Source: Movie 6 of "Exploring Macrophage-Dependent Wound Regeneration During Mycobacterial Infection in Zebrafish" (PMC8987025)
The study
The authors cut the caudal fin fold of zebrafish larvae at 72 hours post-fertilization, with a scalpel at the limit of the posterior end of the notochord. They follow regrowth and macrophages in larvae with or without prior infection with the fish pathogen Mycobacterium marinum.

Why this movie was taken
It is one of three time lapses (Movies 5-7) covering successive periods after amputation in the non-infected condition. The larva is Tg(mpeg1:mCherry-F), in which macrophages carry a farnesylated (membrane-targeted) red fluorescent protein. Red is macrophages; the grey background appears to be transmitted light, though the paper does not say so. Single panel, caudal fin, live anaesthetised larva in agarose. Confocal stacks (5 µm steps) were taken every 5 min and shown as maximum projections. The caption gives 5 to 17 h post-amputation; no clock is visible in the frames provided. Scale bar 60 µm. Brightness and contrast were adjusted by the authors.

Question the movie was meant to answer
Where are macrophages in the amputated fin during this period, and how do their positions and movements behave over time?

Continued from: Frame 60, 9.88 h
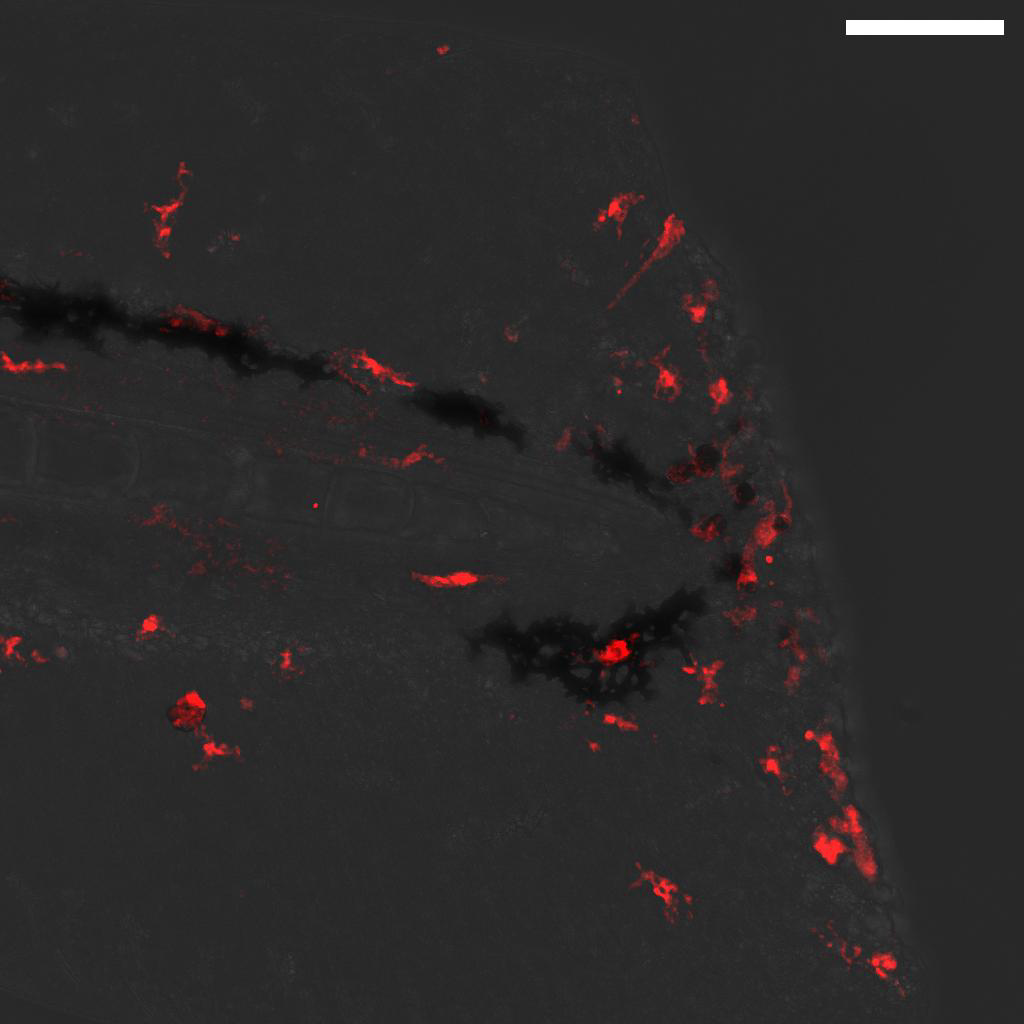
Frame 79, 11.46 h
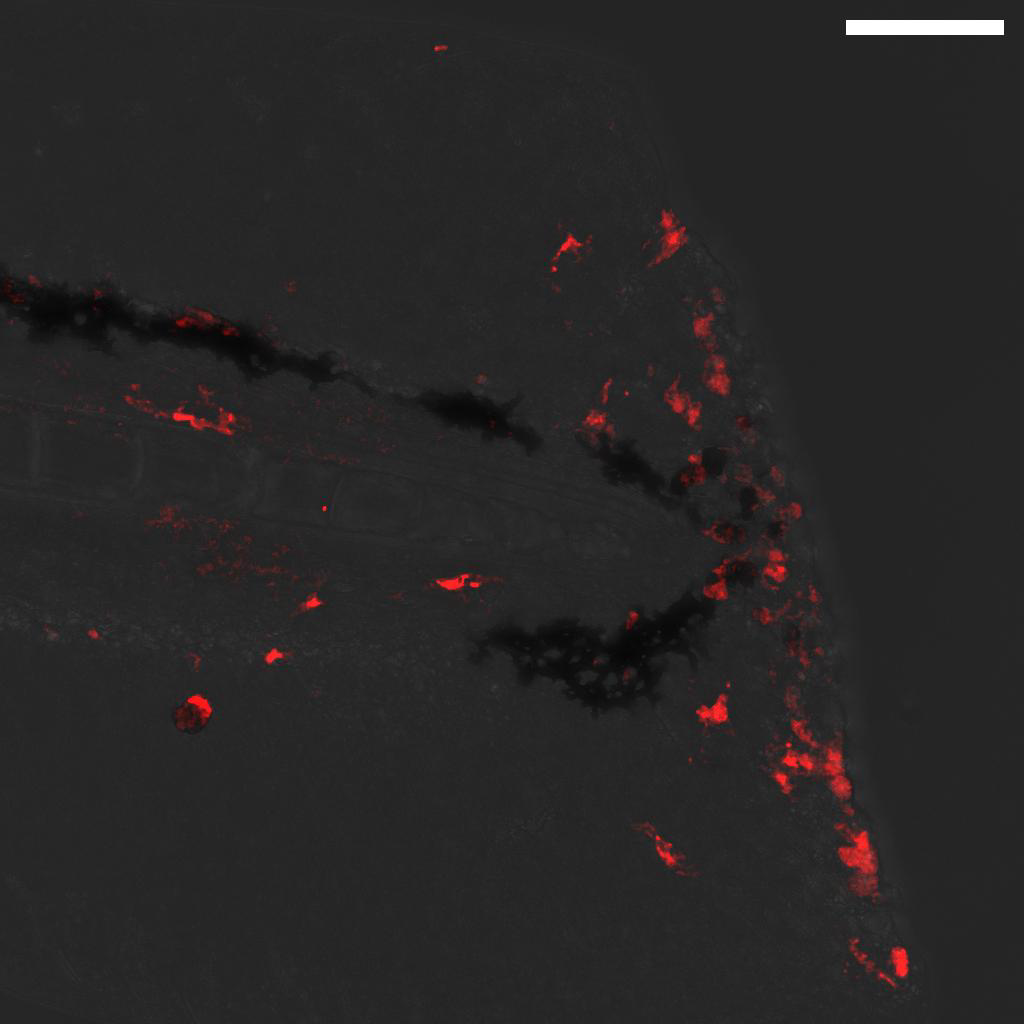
Recruitment continues more than 11 h after amputation, now drawing macrophages from deep in the fin. The ventral macrophage that was beside the round pigmented cell probably travels about 175 µm toward the stump by a winding path, at nearly 2 µm/min. Another follows the dorsal melanophores about 85 µm posteriorly, slowing at their gaps and edges, which supports guidance by tissue borders. A trunk macrophage holds until 10.63 h, then advances about 65 µm. The fold is thinning as a result or because cells leave the field: mCherry area outside the band roughly halves, while the band's stays level.

The compact macrophage on the ventral melanophore moves to its stump-side edge by 10.13 h, lingers, and leaves after 10.96 h to pause just short of the band, so melanophore contact looks like a stopover. The one that had emerged there joins the band by 10.13 h. A fin-margin macrophage climbs about 75 µm dorsally and meets another below the melanophore around 10.88 h; one of the two reaches the ventral band by 11.04 h and the other slips onto the melanophore, so which was recruited is uncertain. Band cells there now cluster more tightly. Conversely, a dorsal macrophage retreats about 25 µm, and another beneath the trunk goes posteriorly and returns.

The pigmented cell and subnotochordal spindle cell stay put.

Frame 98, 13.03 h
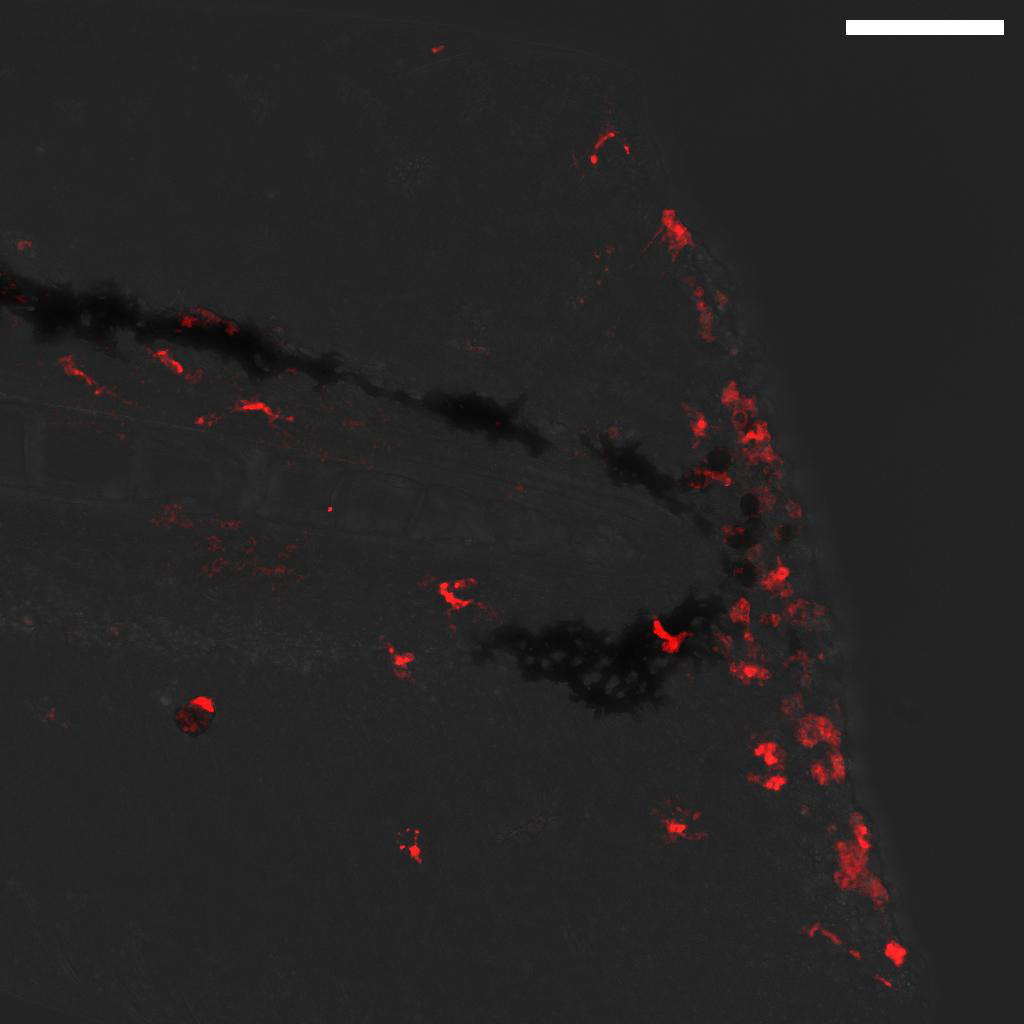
Macrophages are still supplied and redistributed at 13 h, and arrival near the wound still does not commit them to stay. A dorsal macrophage covers about 40 µm and joins the stump band by 12.28 h. In the ventral fold, several converge on the band between 11.95 and 12.53 h and two compact bodies remain beside it, but one cell turns back about 25 µm after 12.70 h. The macrophage that had paused beside the band after leaving the ventral melanophore returns to it, climbing about 35 µm between 12.28 and 12.45 h and staying bright there; a smaller signal had appeared on it by 12.03 h. Such stopovers therefore recur, probably in the same cell. Another dorsal macrophage leaves the band's vicinity at nearly 2 µm/min and patrols the dorsal fin margin.

At least two further macrophages appear along the trunk below the dorsal melanophores, perhaps replacements from more anterior tissue. An anterior ventral macrophage travels about 90 µm ventrally and posteriorly.

Near the notochord tip, a macrophage covers one dark body until about 12.86 h, then slides some 15 µm off it, leaving the body in place, so close apposition there need not mean uptake. The subnotochordal cell trades its spindle for a branched, curled shape without leaving.

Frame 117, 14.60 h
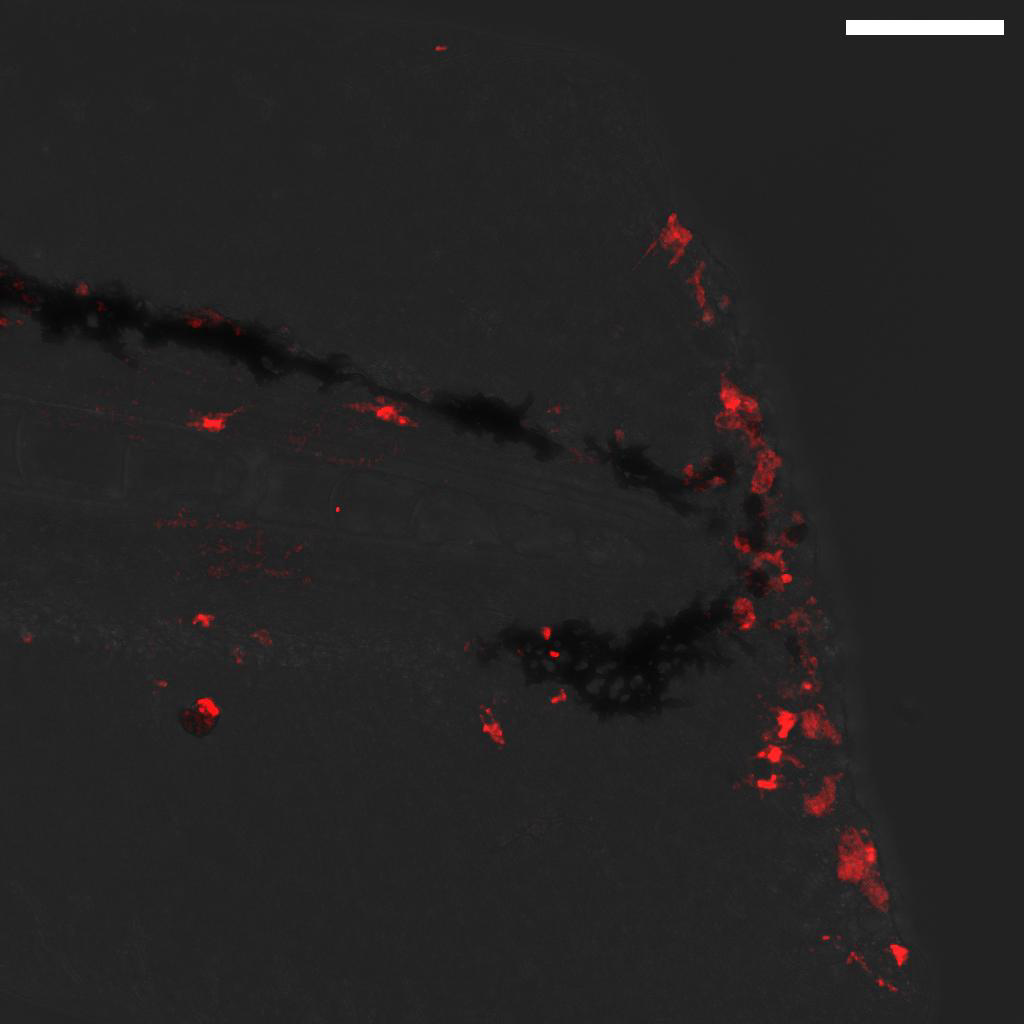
Macrophage traffic in the fin now includes resupply and departure, and even the subnotochordal macrophage leaves. It keeps its branched shape near its long-held site until about 14.0 h, then moves onto the ventral melanophore, ending some 40 µm posterior to that site, so a stay of many hours was not permanent residency. Another macrophage enters along the ventral trunk by 13.28 h and advances about 80 µm, slowing from roughly 2 µm/min, so anterior tissue still feeds the fin, whether for the wound or for trunk patrol.

The melanophore-associated macrophage joins a neighbour at the stump by 13.11 h. One of that pair then slides ventrally along the cut to form a cluster of three compact bodies, while the other leaves the band between 13.94 and 14.19 h, heading about 25 µm back toward the melanophore. The cell that had turned back from the band earlier climbs some 50 µm to the melanophore by 13.28 h and is then largely masked. The macrophage patrolling the dorsal margin passes near the stump without joining it and travels over 80 µm anteriorly by 14.35 h; it is not evident above the melanophores at 14.60 h, perhaps masked. It may no longer respond to wound cues.

Two ventral macrophages probably descend, then climb toward the melanophore. The stump band persists, consistent with retention balancing turnover.

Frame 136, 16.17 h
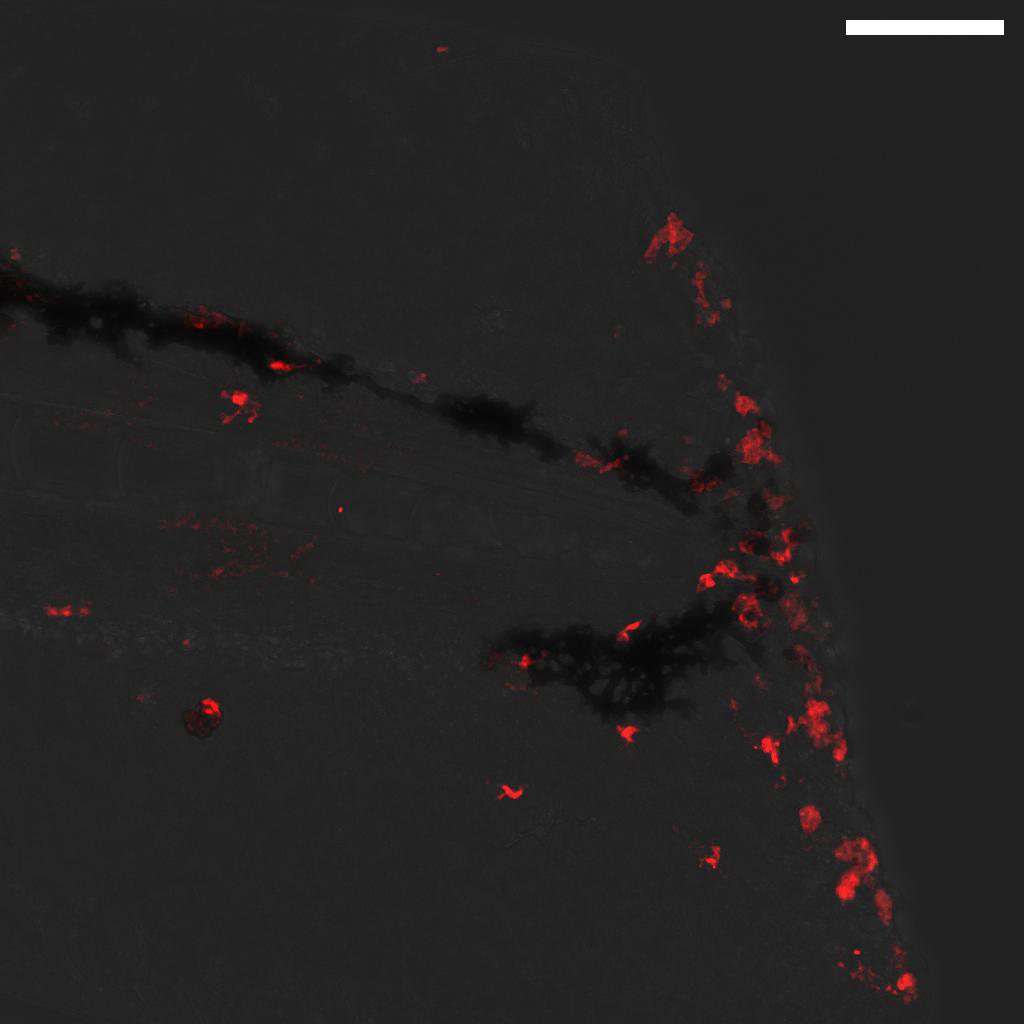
The macrophage reserve around the wound is mobile in both directions. The macrophage that entered along the ventral trunk probably turns back, travelling about 60 µm anteriorly between 14.85 and 15.68 h, so its entry looks more like trunk patrol than wound supply.

Recruitment still occurs locally. A macrophage on the ventral melanophore follows its dorsal edge about 55 µm to the stump by 15.43 h, then lingers branched beside the notochord tip. It is probably not the former subnotochordal cell, because a signal fitting that one stays on the anterior part of the melanophore until about 15.5 h. In the ventral fold, another covers about 80 µm toward the ventral stump, pausing from 15.43 to 15.92 h, while its neighbour descends about 55 µm and then climbs back some 35 µm, a search without sustained wound bias.

Departure from the stump also occurs. One member of the compact ventral cluster detaches after 14.77 h and travels about 35 to 40 µm to the ventral edge of the melanophore by 15.10 h, where melanin then hides it. A macrophage already on the melanophore crosses about 60 µm from its stump side to its anterior tip between 15.59 and 16.01 h, at over 2 µm/min. Dorsally, a macrophage probably leaves, moving about 30 µm anteriorly along the melanophores after 15.68 h. The band nevertheless persists, as local retention would predict.

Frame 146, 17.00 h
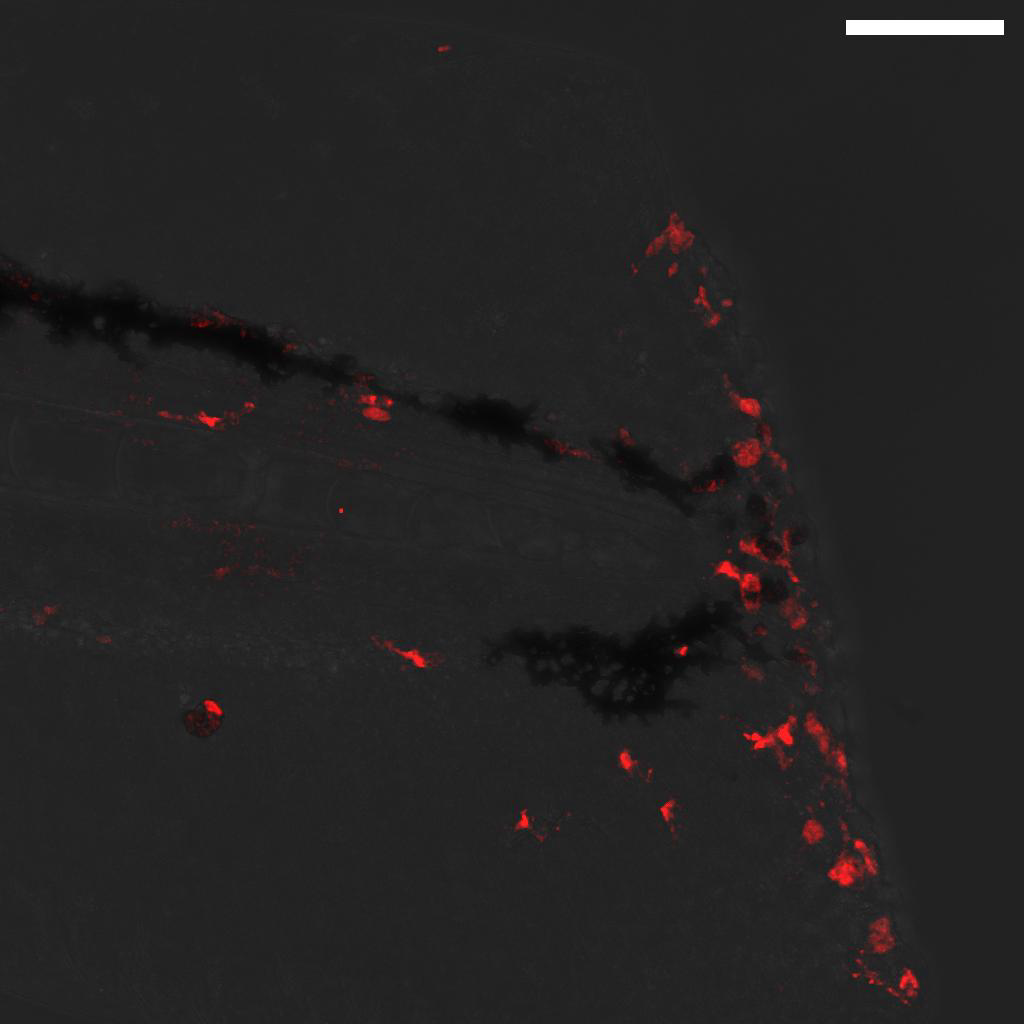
By 17 h the macrophage response combines a persistent stump population with mobile cells that sample the fin, with no visible collective departure. At the anterior tip of the ventral melanophore, a macrophage holds until about 16.42 h, then migrates some 40 µm away from the wound, starting near 2 µm/min and slowing. A second crosses the same melanophore about 20 µm toward the stump, briefly masked by melanin, so opposite choices arise from one stopover.

Dorsally, one macrophage advances about 40 µm wound-ward and stops below the melanophores by 16.83 h, whereas the probable leaver moves about 15 µm anteriorly and stalls. In the ventral fold, one loops back and another retreats about 25 µm, which fits patrol.

A ventral band macrophage extends inward from about 16.75 h and meets a returning neighbour, so cell contact may also shape retention. Macrophages still surround dark bodies near the notochord tip; probably local clearance or support of regrowth continues, but mCherry cannot reveal their inflammatory state.

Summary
After amputation, wound signals bring macrophages to the stump, where local cues seem to hold them while debris is cleared and the fold prepares to regrow. By 5 h recruitment is well advanced, and mpeg1-driven membrane mCherry shows macrophages lining the cut. This band persists to 17 h, while the macrophage pool in the rest of the fin shrinks: mCherry area outside the band falls more than fivefold, and the band's share rises from about half to about 80%. Band members change. Arrivals come from the ventral fold (about 7.5 h), dorsal fold (8.06 and 9.88 h) and deeper fin (about 12.2 h), usually in bursts near 2 µm/min. Some leave (from 7.81, about 14.0 and 14.8 h, probably after 15.68 h), others slide along the cut. Outlying cells mix biased travel with patrol, reversals and stops at melanophores. By 13 to 17 h the dorsal fold away from the stump is nearly empty, while the ventral fold and trunk keep mobile cells. The subnotochordal macrophage holds one site for about 9 h, then leaves after about 14.0 h. Round and elongated forms coexist at the stump throughout, so shape alone does not reveal a cell's task.

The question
The movie answers this largely. It clearly shows that macrophages concentrate in a band just inside the cut from 5 to 17 h (compare 5.00, 8.48, 13.03 and 17.00 h), with progressively fewer cells in the fold and along the trunk, the steepest thinning falling between about 10 and 11.5 h. Some of those cells join the band; others leave the field. Movement is bidirectional: dorsal cells arrive by 8.06 h, one ventral cell leaves around 7.81 to 8.48 h, another after 14.77 h, and others patrol. No collective departure occurs by 17 h. This fits a plateau between the companion movies, in which the band builds up during the first 12 h and loses more than half its signal area from 18 to 30 h. Long-range identities, exact numbers and residence times remain uncertain because cells merge in projection, melanin masks them and some cross the field boundary. One larva per period cannot establish typical behaviour, and mCherry cannot show inflammatory state or effect on regrowth.

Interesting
Macrophages repeatedly follow melanophore borders or pause on them (9.39 to 17.00 h), and one probably left the ventral melanophore, waited beside the stump and returned. Melanophores, or tissue planes beside them, may guide migration. In other work, macrophages make long contacts with a different neural crest-derived population at the fin tip (PMC8566576). I am moderately sure of the association and unsure of cause, since projection can mimic contact. Tracking in 3D in pigment-deficient or melanophore-ablated larvae would test this.

Dark bodies persist near the notochord tip for 12 h; some stay ringed by mCherry, others are covered and then uncovered. Macrophages may hold melanin they cannot degrade, and may fail to engulf some bodies. Persistence is clear, uptake only probable. Higher-resolution 3D imaging with phagosome or lysosome markers would distinguish the two.

The trunk axis shifts posteriorly and slightly ventrally by about 12 to 19 µm, judged by the pigmented round cell, a notochord spot and the melanophores, while a dorsal fold spot and the outer stump edge hardly move. The larva has therefore not simply slid; axial tissue closes on a nearly fixed edge, and the edge shows no outgrowth by 17 h. Stump contraction, tissue moving into the wound or relaxation of the body axis could explain it. The shift is certain, its cause is not. Uncut controls and photoconverted notochord and epidermal cells would separate these.

